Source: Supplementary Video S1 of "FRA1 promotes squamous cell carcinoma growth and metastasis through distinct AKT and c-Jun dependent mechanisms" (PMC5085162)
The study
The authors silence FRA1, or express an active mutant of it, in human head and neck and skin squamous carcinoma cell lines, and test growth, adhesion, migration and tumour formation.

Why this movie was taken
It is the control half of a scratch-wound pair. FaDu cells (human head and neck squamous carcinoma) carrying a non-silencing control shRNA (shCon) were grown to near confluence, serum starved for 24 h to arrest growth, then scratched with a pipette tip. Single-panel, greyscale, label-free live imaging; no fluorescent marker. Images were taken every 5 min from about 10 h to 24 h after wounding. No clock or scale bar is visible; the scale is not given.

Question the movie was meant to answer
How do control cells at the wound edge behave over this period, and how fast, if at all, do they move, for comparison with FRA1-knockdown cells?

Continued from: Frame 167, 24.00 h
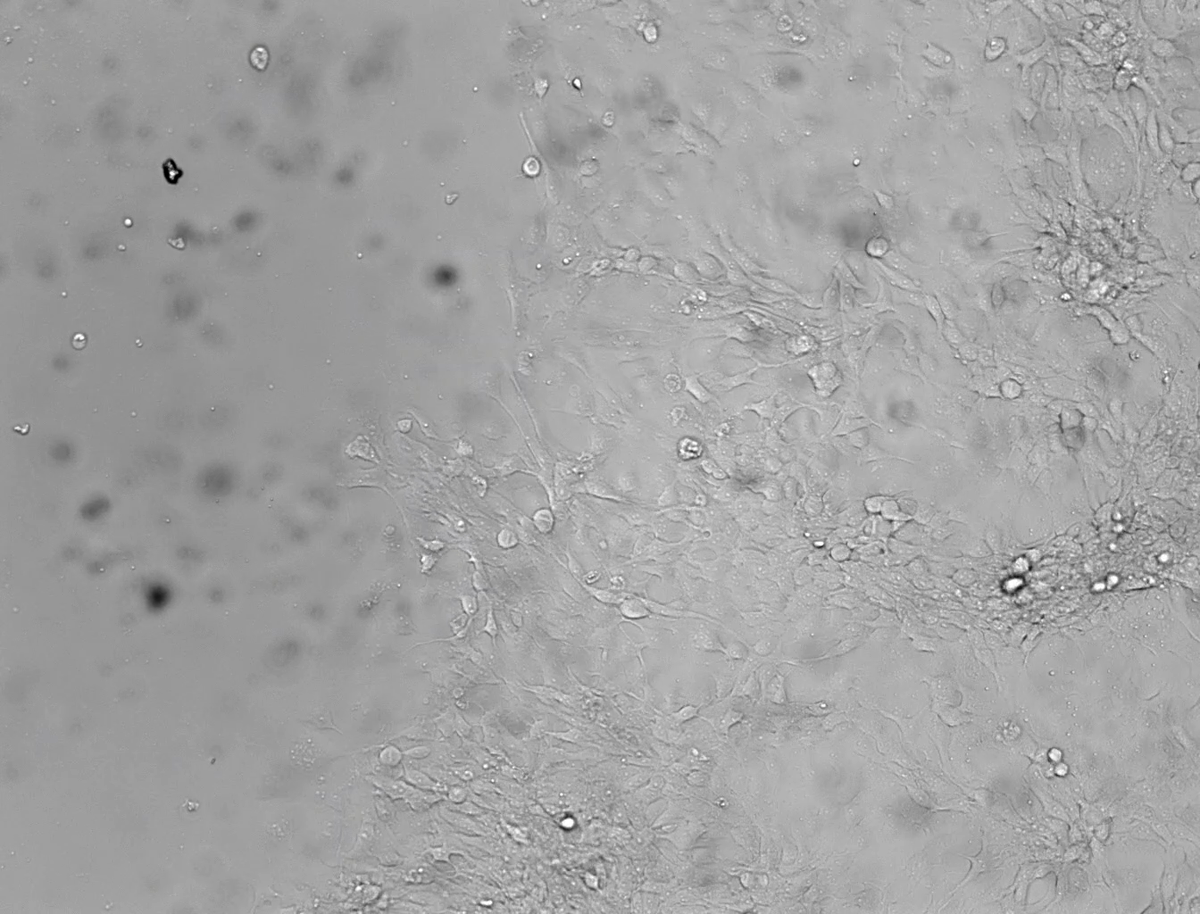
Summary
FaDu squamous carcinoma cells migrated into the scratch as a joined sheet from 10 h to 24 h. Displacement usually fell with distance behind the edge, which fits traction made near the front and passed back through cell-cell junctions, although this movie measures neither force nor junction proteins. The margin was compact and fairly steady until about 15 h, then moved roughly one and a half times faster between about 15.7 h and 21.9 h before slowing again. From 17 h it became uneven: an upper multicellular lobe pushed out, a second lobe followed below the bay by 20.12 h, and cells had largely filled the bay by 23.66 h. Division ran through the whole movie despite starvation, with a metaphase plate by about 10.9 h and plates splitting into daughters from 12.87 h. Some mitoses were abnormal: one cell cleaved into three at about 14.1 h, and another blistered and died at 14.05 h after about three hours in metaphase. A cell in the wound spread, picked up a granular fragment, crawled away and back, flattened by about 16.3 h and was reached by the sheet around 19 h. The wound was still open at 24 h.

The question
Edge cells moved forward throughout, mostly in contact with their neighbours. Between 10.00 h and 24.00 h the margin gained very roughly 12 to 16 cell widths, about one per hour, and covered just over half (53%) of the cell-free area in view. Local speed varied: the middle lagged at 14.30 h, the lobes led at 20.12 h, and the bay later caught up. The movie answers the control half clearly in direction and partly in speed, because it lacks a scale and the opposite wound edge is out of view. In the companion movie, which should be the FRA1 knockdown, the edge advances only about a third as far over its whole length if the magnifications match. That fits this movie being shCon, but one field of each cannot establish the effect of FRA1.

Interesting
1. Cells divide in a starved sheet, even at its front, and some divide abnormally, with a Y-shaped plate giving three daughters and a long metaphase ending in death. Normal division is clear from the plates; the cause of the errors is unknown. Extra centrosomes are a plausible guess in carcinoma cells. Imaging H2B with a centrosome marker would test this, and mitomycin C would show how much division adds to the advance.

2. The sheet behind the front reorganises into dense knots joined by strands, with thinner areas between (20.12 h, 24.00 h). Actomyosin contraction or uneven adhesion could gather the cells; partial loss of epithelial character is possible. Some strands near 20 h are instead rounded mitotic cells held by retraction fibres. The change in form is clear, the mechanism speculative. Traction force microscopy, myosin inhibition and E-cadherin and vimentin staining would separate these.

3. The isolated wound cell moves away from the sheet at 13.63 h, far faster than the margin, then turns back after 14.55 h. Junctions may restrain sheet cells while sustaining their direction. This rests on one cell, which was also carrying a fragment, so confidence is low. Tracking many isolated and sheet cells, with and without E-cadherin blockade, would test it.

